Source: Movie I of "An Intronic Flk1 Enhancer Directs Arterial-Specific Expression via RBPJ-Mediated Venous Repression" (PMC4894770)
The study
The authors test a piece of the 10th intron of the mouse gene Flk1 (a VEGF receptor), called Flk1in10, as a possible enhancer. They place it in front of a reporter gene in transgenic mice and zebrafish and ask where and when it is active in blood vessels.

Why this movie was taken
It is part of the basic description of the fish reporter line, cited for intersegmental vessels at 48 hours post fertilization. The embryo appears to be tg(Flk1in10:GFP;kdrl:HRAS-mCherry), with no treatment mentioned. Green is GFP driven by the mouse enhancer; red is mCherry driven by the pan-endothelial kdrl promoter, marking endothelial cells. Single two-colour panel, 200 frames. Frame interval, total duration, scale and orientation are not given.

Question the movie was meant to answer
Which intersegmental vessels show GFP, and is there any relation between GFP in a vessel and the direction of blood flow through it?

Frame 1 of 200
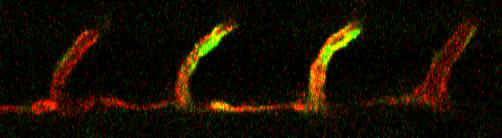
These are intersegmental vessels in the trunk of a zebrafish embryo, fine endothelial tubes running between the somites. In zebrafish generally, all of them first sprout from the dorsal aorta and join dorsally into a longitudinal vessel. From about 1.5 days, sprouts from the posterior cardinal vein connect to roughly half and turn them into veins. Arterial vessels then carry blood dorsally from the aorta, and venous ones return it ventrally to the cardinal vein. The movie asks whether Flk1in10 activity follows this division.

Membrane-targeted mCherry marks the endothelium of four vessels, and paired walls in several stretches suggest open lumens. They meet a thin longitudinal endothelial strand, whose identity I would leave open because orientation is not given. The two middle vessels express GFP strongly, while the outer two are almost entirely mCherry, with only faint GFP along their walls. Within the positive vessels, GFP is concentrated in elongated stretches, probably individual endothelial cells with more reporter. In the third vessel a compact GFP-bright body also lies partway along, inside the curve; it could be more endothelium or a blood cell in the lumen. The strand has a small GFP-positive patch.

The enhancer is therefore unevenly active among neighbouring vessels that all express kdrl. A still frame cannot show flow direction, so artery or vein remains unassigned; that needs blood cells tracked through the lumens.

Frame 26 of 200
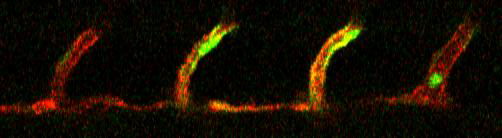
Blood flows in opposite directions in the two kinds of vessel: toward the longitudinal strand in the GFP-low outer pair and away from it in the GFP-high middle pair. Rounded, GFP-bright cells with almost no mCherry reveal it, so at least some circulating cells contain GFP, through reporter expression in blood cells, GFP inherited from their precursors or, less likely, autofluorescence.

In the first vessel one cell enters at the far end and can be followed frame by frame to the strand, taking about a dozen frames. In the last vessel several cells cross the same way, each in only a few frames. In the third vessel the compact body beside the bright wall moves off to the far end, so it was a blood cell, and a second follows from below. In the second vessel a cell enters at the base, hesitates for several frames below the bright stretch of wall, then runs to the far end.

The largest steps in the last vessel recur about every eight frames, and the hesitating cell is released at one of these moments, as expected if heartbeats drive the flow. The wall GFP pattern does not change. Which pair is arterial still depends on which side is dorsal.

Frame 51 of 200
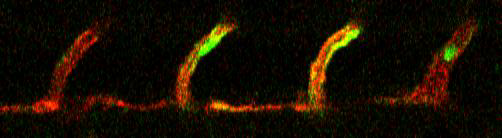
Blood keeps the same opposite directions in the GFP-high and GFP-low vessels. In the third, GFP-high vessel a labelled cell appears near the base and reaches the far end over five consecutive frames, away from the longitudinal strand, with its steps shortening from nearly two cell diameters to about one. In the second, a cell climbs from the lower part past the bright wall patch toward the far end. Its image merges with wall GFP there, but its positions before and after line up.

In the GFP-low last vessel, traffic toward the strand is intermittent. After an earlier cell leaves, two dimmer ones travel down in file, the lumen is mostly free of labelled cells for some frames, another crosses with one long final step, and a bright cell is now partway along. The dimmer pair may carry less GFP or lie off the focal plane. Unlabelled blood cells could fill the apparent gaps.

No labelled cell enters the first vessel, which does not show that its flow has stopped. The bright endothelial stretches stay fixed as cells pass them, so reporter level and flow direction differ together between the two pairs.

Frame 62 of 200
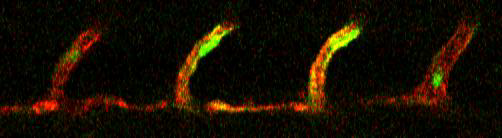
Blood in both GFP-low outer vessels flows toward the longitudinal strand, while the GFP-high third vessel carries a cell the opposite way at the same time. In the last vessel the bright cell partway along reaches the junction and leaves, two cells follow close together, and another enters at the far end and is now close to the strand. In the first vessel a faint cell emerges at the far end and moves to the middle in short steps of half a cell diameter or less. It travels more slowly than those in the last vessel, perhaps because its lumen is narrower or the driving pressure lower.

In the third vessel a cell appears at the base, creeps for two frames, then takes steps of over one and about two cell diameters toward the far end. The long step falls in the same frames as the long final step in the last vessel, so one pulse probably drives both, in opposite directions. In the second vessel the cell seen earlier leaves at the far end.

The wall GFP pattern is unchanged. Low enhancer activity accompanies flow toward the strand and high activity flow away from it; artery or vein identity still depends on orientation.

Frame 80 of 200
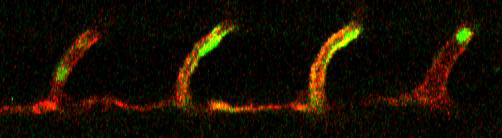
Blood keeps flowing toward the longitudinal strand in both GFP-low vessels. In the last vessel the bright cell near the junction leaves, no labelled cell is seen for about ten frames, a dim cell crosses in about one-diameter steps, and finally a much brighter cell enters at the far end. In the first vessel the mid-vessel cell runs on to the junction and disappears. A new one then enters, creeps through the far third for several frames, and suddenly takes two steps of about one and one and a half cell diameters as another cell comes in behind it.

That uneven advance probably reflects heartbeat-driven pulses: the first vessel's earlier cell also surged about sixteen frames before, two of the eight-frame intervals that separate fast steps elsewhere. A cell briefly held up in a narrow lumen may add to it. At its fastest this vessel matches the dim cell in the last, although its usual steps are shorter.

No labelled cell crosses the GFP-high pair for most of this interval, and only at its end does a weak signal appear at the base of the third vessel. The wall GFP pattern holds, so it does not follow the coming and going of labelled cells.

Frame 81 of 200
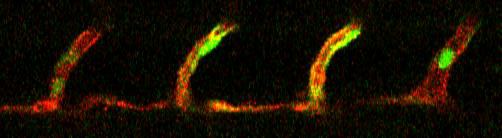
Blood is carrying the same bright cell down the GFP-low last vessel toward the longitudinal strand. Between these consecutive frames it goes from the far end to mid-vessel, just under two of its own diameters, keeping its brightness and size. It nearly fills the lumen, with mCherry-marked wall close on both sides, so cells this size probably pass here in single file. It looks slightly drawn out along the vessel, either from squeezing or from moving during the scan.

In the first vessel two dimmer cells advance together toward the strand, each by about one diameter. The second was already in the far part before this step, so it is a following cell and not noise. Their steps are shorter than in the last vessel, so flow is probably slower here at the same moment of the pulse.

In the third, GFP-high vessel the signal at the base moves away from the strand by more than half a cell diameter while cells in the outer vessels move toward it. Three vessels are thus read in the same frame pair, and the GFP-high one runs opposite to both GFP-low ones. The second vessel shows no traceable cell, and wall GFP is unchanged.

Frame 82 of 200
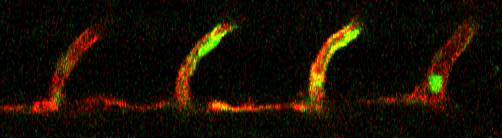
Blood carries the same bright cell on to the base of the GFP-low last vessel, just short of the longitudinal strand. It has kept its size and brightness over three consecutive frames and moved only toward the strand. This step, roughly one and a half cell lengths, is somewhat shorter than the last. The mCherry-marked endothelium flares out at the junction, and blood slows where a lumen widens, but a weaker phase of the heartbeat would look the same. The cell's squared-off upper edge may come from movement during the scan, so I would not read it as deformation.

In the first vessel both dim cells also shorten their steps, the leader reaching the junction and the follower moving through mid-vessel. The follower is far from any junction, so its slowing favours a shared fall in driving pressure over widening of the last vessel.

In the third, GFP-high vessel the cell takes another step away from the strand, about as long as its last, and forms a brighter patch in the lower part of the vessel. Its direction is now consistent over three frames. The second vessel shows no traceable cell, and the wall pattern holds.

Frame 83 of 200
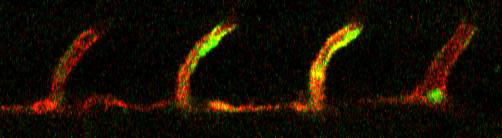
Blood delivers the tracked cell into the junction between the GFP-low last vessel and the longitudinal strand. It advances a little under one cell diameter, less than in either of the two previous steps, so it has slowed progressively on approach. The ebbing phase of a heartbeat probably contributes, since cells in the first vessel slowed as well; a wider lumen or a bend in the path could add to it.

The cell is also dimmer and mixed with mCherry signal. It has probably begun to leave the focal plane or pass beside junctional endothelium, because reporter content should not fall between consecutive frames. Whether it turns into the strand or continues past it cannot be seen yet. That route would help identify the strand.

In the first vessel the leading cell is fading at its own junction, while the dim follower advances past mid-vessel toward it. In the third, GFP-high vessel the cell keeps moving away from the strand, again by a little more than half a cell diameter, and is now past mid-vessel. The outer and middle vessels therefore still run in opposite directions, and the wall pattern is unchanged.

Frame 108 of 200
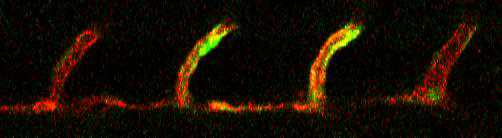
Blood crosses all the vessels that show labelled cells in their established directions. In the third, GFP-high vessel the cell past mid-vessel continues away from the longitudinal strand to the far end, its last step exceeding a cell diameter. Much later another cell appears at the base of this vessel and hovers there for several frames. In the first vessel the dim follower reaches the strand side and leaves, after which no labelled cell is seen.

In the GFP-low last vessel the tracked cell fades at the base and never appears in the strand on either side, so it probably passed out of the focal plane. The strand could be just the grazed edge of a wider vessel, and its identity stays open. Two further cells then cross toward the junction, one with a step of more than two and a half diameters. After an empty-looking spell two more follow, the first creeping before a sudden long step, the second slowing as it nears the base.

Slow and fast steps alternate within one vessel at the same places, so timing, probably the heartbeat, matters more than position. Varied brightness probably reflects GFP content or depth.

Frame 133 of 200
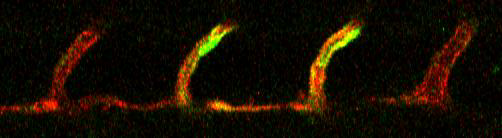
Blood in the third, GFP-high vessel carries the cell that hovered at its base all the way to the far end, away from the longitudinal strand, in about ten consecutive frames. Its steps are mostly around half a cell diameter, so this is the best-sampled passage in the GFP-high pair so far. A dimmer signal appears briefly behind it, and at the end of the interval another cell climbs the same vessel. In the second, also GFP-high, a new cell is just appearing at the base.

In the GFP-low last vessel the dim cell leaves the junction, then a rapid run of cells crosses toward the strand, two of them sharing the lumen at times. No labelled cell is seen there over the last ten or so frames, although unlabelled blood may still be flowing.

With the lumen clear, a faint line of GFP remains along one wall of this vessel. It stays in place while cells come and go, so it is probably weak enhancer activity in the endothelium: low, rather than absent. The first vessel shows no clear labelled cell but has a similar faint wall line. Cells climb past the bright wall of the middle pair without changing it.

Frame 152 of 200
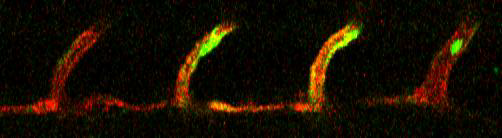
Blood in the second, GFP-high vessel carries a labelled cell from near the base to the far end in about five frames, away from the longitudinal strand. Its longest steps approach two cell diameters and those at either end are shorter, as one driving pulse would produce. In the third vessel the cell already on its way disappears into the bright far part. Both GFP-high vessels thus carry blood the same way.

Labelled cells return to the GFP-low last vessel after an apparently empty spell. Two weakly labelled cells come down close together, then a pair of brighter ones crosses, then a dim one, each toward the strand and each including a step of one and a half diameters or more. A much brighter cell is now in the far half. The fast steps again fall about eight frames apart.

The first vessel shows no distinct labelled cell. GFP walls in all four vessels keep their pattern, so the difference in enhancer activity is stable over many apparent pulses, while blood moves past in opposite directions.

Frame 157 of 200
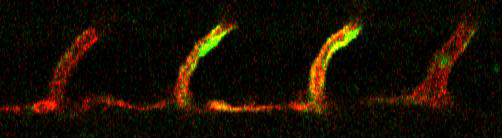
Blood is carrying labelled cells toward the longitudinal strand in the GFP-low last vessel, at clearly unequal speeds. The bright cell in the far half is at the flared base one frame later, a step of a little over three cell diameters, and is gone in the next frame. Its high brightness in both frames suggests one cell. After a short gap a much dimmer cell enters at the far end and moves first about one diameter, then nearly one and a half, to mid-vessel.

Earlier cells covered the same stretch in anything from one to several frames. The very long step comes when the eight-frame rhythm of fast steps predicts it, so sampling different phases of the heartbeat probably explains most of the spread; resistance when a cell enters a narrow lumen could add to it.

While the lumen is clear, faint GFP persists along one wall, again fitting weak endothelial expression. No labelled cell crosses the GFP-high pair or the first vessel in these few frames. The fixed wall pattern in the middle pair is what endothelium without passing cells should look like.

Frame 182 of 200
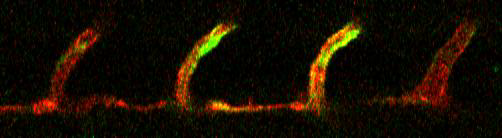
Blood in the second, GFP-high vessel carries a compact labelled cell from the base to the far end, away from the longitudinal strand, over about nine frames. It creeps through the lower part, then takes steps of about one and a half cell diameters past the fixed bright wall. The signal near the strand and the later brightening at the far end are therefore one moving cell, opposite in direction to the outer vessels.

In the third vessel another cell climbs from the lower part by one diameter, then abruptly all but stops where the vessel curves, just short of the bright wall stretch. It stays there for the rest of the interval, moving only slightly. It could be wedged in a narrow lumen or adhering to the wall, and its cell type is unknown.

In the GFP-low first vessel, where labelled cells had been absent for a long time, three now pass or enter in turn, all moving toward the strand. The quiet spell was probably scarcity of labelled cells rather than stopped flow. The last vessel also carries several cells to its base. Faint wall GFP persists midway along the first vessel, again indicating low rather than absent enhancer activity.

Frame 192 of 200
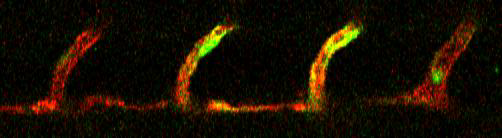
Blood carries another labelled cell toward the longitudinal strand in the GFP-low last vessel. After a mostly empty-looking spell, the cell appears in the far part and moves in steps of about two thirds of a diameter, lengthening to about one as it approaches the flared base. This passage lacks the slowing of some earlier cells, so nearness to the junction does not by itself slow a cell; heartbeat phase could explain both.

In the first vessel, the cell that entered at the far end continues through mid-vessel, with steps approaching one diameter, and fades at the strand side. It too flows toward the strand.

In the third, GFP-high vessel the held cell slips forward about half a diameter away from the strand within two or three frames and then stops again beside the bright wall. The slip comes at the moment the first vessel's cell is moving fastest, so a pulse may have pushed it, but wall contact or tight fit still holds it back. No other labelled cell passes it. The second vessel shows none, and wall GFP is unchanged. If the strand side proves ventral, the GFP-low pair would be veins and the GFP-high pair arteries.

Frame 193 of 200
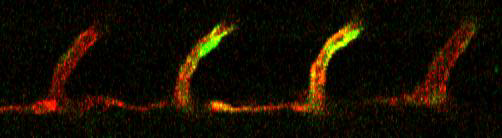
Blood has probably carried the bright cell into the junction between the GFP-low last vessel and the longitudinal strand. In one frame the compact GFP signal disappears from just above the flared base, and a faint, diffuse patch mixed with mCherry signal remains about one and a half cell diameters further on, at the junction. The cell tracked earlier also dimmed here, so cells probably leave the focal plane or pass beside junctional endothelium at this point. The patch could instead be a different, weakly labelled cell.

If it is the same cell, it sped up on approach, because its preceding steps were shorter. That weakens the idea that the widening lumen slowed the earlier cell and favours heartbeat phase. No distinct cell enters the strand, so the onward route remains hidden.

The first vessel shows an open lumen between mCherry-marked walls and no clear labelled cell. In the third, GFP-high vessel the held cell stays where it stopped, beside the bright wall, even though blood in the last vessel is moving fast at this moment. The wall pattern of the middle pair is otherwise unchanged.

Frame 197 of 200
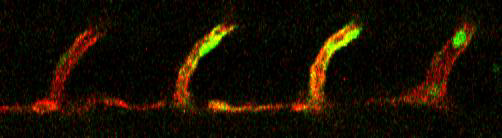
Blood carries two labelled cells in single file toward the longitudinal strand in the GFP-low last vessel. A moderately bright cell enters at the far end and passes mid-vessel to the flared base over four consecutive frames. Its steps shorten from about one and a half cell diameters to just under one, repeating the slowing of the bright cell tracked frame by frame earlier.

A much brighter cell enters behind it and, over the last step, advances about as little, although it is still in the unflared part of the vessel. Both probably slow together because the driving pressure is ebbing between heartbeats, as the recurrence of fast steps about every eight frames also suggests, so widening of the lumen need not explain it. The leading cell dims at the base as earlier ones did, probably by leaving focus.

The first vessel shows an open lumen without a clear labelled cell. In the third, GFP-high vessel the held cell remains beside the bright wall and makes no clear progress, and the second shows no passing cell. Endothelial GFP in the middle pair stays fixed.

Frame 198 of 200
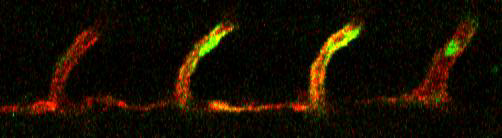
Blood moves the bright following cell another step toward the longitudinal strand in the GFP-low last vessel, by just under one cell diameter, about the same as its previous step. The cell stays bright, so its identity is secure. It is still above the flared base, so two slow steps in a row in the unflared part show that flow can be slow without any widening of the lumen. An ebbing heartbeat remains the likely cause, because these frames fall at the slow part of the eight-frame rhythm, but a large cell filling a narrow lumen could also be held back by the wall. Its more slanted outline may only reflect movement during the scan.

The leading cell is no longer distinct at the base. Only a faint GFP remnant remains nearer the junction, which is probably its edge leaving focus.

The first vessel shows no clear labelled cell. In the third, GFP-high vessel the held cell is still beside the bright wall, and the second shows no passing cell; the wall pattern is unchanged.

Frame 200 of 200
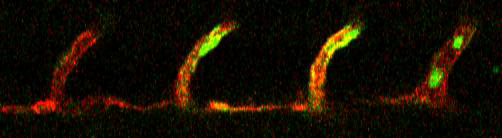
Blood carries two labelled cells toward the longitudinal strand in the GFP-low last vessel as the movie ends. The bright following cell advances just under one cell diameter, then about one and a quarter as it nears the flared base. It speeds up where the lumen begins to widen, so widening alone does not set its speed; a rising phase of the heartbeat is more likely, because the smaller cell entering behind it also lengthens its step. That cell, first dim, becomes bright, probably as it comes into focus. The first vessel shows no clear labelled cell, and the held cell in the third stays beside its bright wall.

Across the movie, every labelled cell that could be followed in the two GFP-low vessels moved toward the strand, and every one in the two GFP-high vessels moved away from it. Enhancer activity therefore divides these four vessels in the same way as flow direction. Flk1in10 is classed as an arterial enhancer that also labels arterial endothelium in zebrafish [PMC11896612]. On that basis the GFP-high pair are probably arteries carrying blood dorsally and the GFP-low pair veins, with the strand on the ventral side. The movie itself gives no orientation.

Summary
Blood flows through the trunk intersegmental vessels in two opposite directions while their endothelium keeps a fixed pattern of enhancer activity. All four vessels express kdrl:mCherry, yet from frame 1 to 200 the middle two have strong Flk1in10:GFP, about eight times the outer pair in displayed signal and concentrated in elongated stretches that are probably individual endothelial cells. The outer two show only faint wall GFP. The wall pattern does not measurably change, as expected if the recording is short compared with the turnover of GFP.

Circulating cells containing GFP reveal the flow. They move toward the longitudinal strand in the GFP-low last vessel (about thirty cells; for example frames 80–83 and 194–200) and first vessel (seven cells; for example frames 3–16, 72–82 and 178–188). They move away from it in the GFP-high second vessel (frames 14–24, 46–52, 133–138, 162–170) and third vessel (for example frames 30–34, 58–62, 80–86, 105–118). Speed rises and falls with a period of about 8.1 frames in all four vessels, probably the heartbeat. At the 162 beats per minute reported for wild-type fish at two days [PMC10721208], a frame would last about 45 ms and the movie about 9 s, but this is an estimate.

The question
The movie answers it for these four vessels. The middle two show GFP strongly and the outer two faintly. GFP-high vessels carry blood away from the strand and GFP-low vessels toward it, with no exception among the cells followed. Intersegmental arteries carry blood dorsally and veins ventrally, so one pair is arterial and the other venous. Orientation is not given, but Flk1in10 is classed as an arterial enhancer [PMC11896612], which makes the GFP-high pair the probable arteries and puts the strand on the ventral side. That assignment uses outside knowledge, and four vessels in one embryo are few.

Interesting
First, the speed peaks in the GFP-high pair come about one frame, roughly a tenth of a cycle, before those in the GFP-low pair, and the second vessel has the strongest pulsation. A pulse should reach arteries before veins, so this independently fits the arterial reading, with moderate confidence because the cells are few. Faster imaging with the aorta and heart in view would test it. Lumen width at the base is not needed to explain slowing: cells there are slow or fast according to phase.

Second, one cell in the third vessel takes a long step at frames 169–170, then nearly stops at the curve, slips forward around frames 183–186 and stays until frame 200, with no labelled cell passing it. A cell at a similar place in frames 1–3 paused and then left. Wedging in a narrow lumen or adhesion to the wall could do this; the cell type and cause are guesses. A leukocyte marker and a plasma dye would tell whether it sticks and whether it blocks flow.

Third, circulating cells carry bright GFP with little visible mCherry. The enhancer may act in blood cells, or they may inherit GFP from precursors shared with endothelium; autofluorescence is less likely. The cells are certain, their origin unknown. Crossing to gata1:dsRed and imaging fish without the GFP transgene would test this.

Fourth, GFP is patchy within positive vessels and faint in the outer ones, and one strand segment between the middle vessels is also positive (frames 1–200). Patches could reflect mixed endothelial identities or transgene mosaicism. In other work venous endothelial cells migrate into a vessel that becomes a vein and displace its arterial cells [PMC6294260], so faint GFP could be low activity or protein left in cells of arterial origin. The pattern is certain, the cause a guess. A destabilised GFP, gfp in situ hybridisation and imaging from sprouting onward would help.

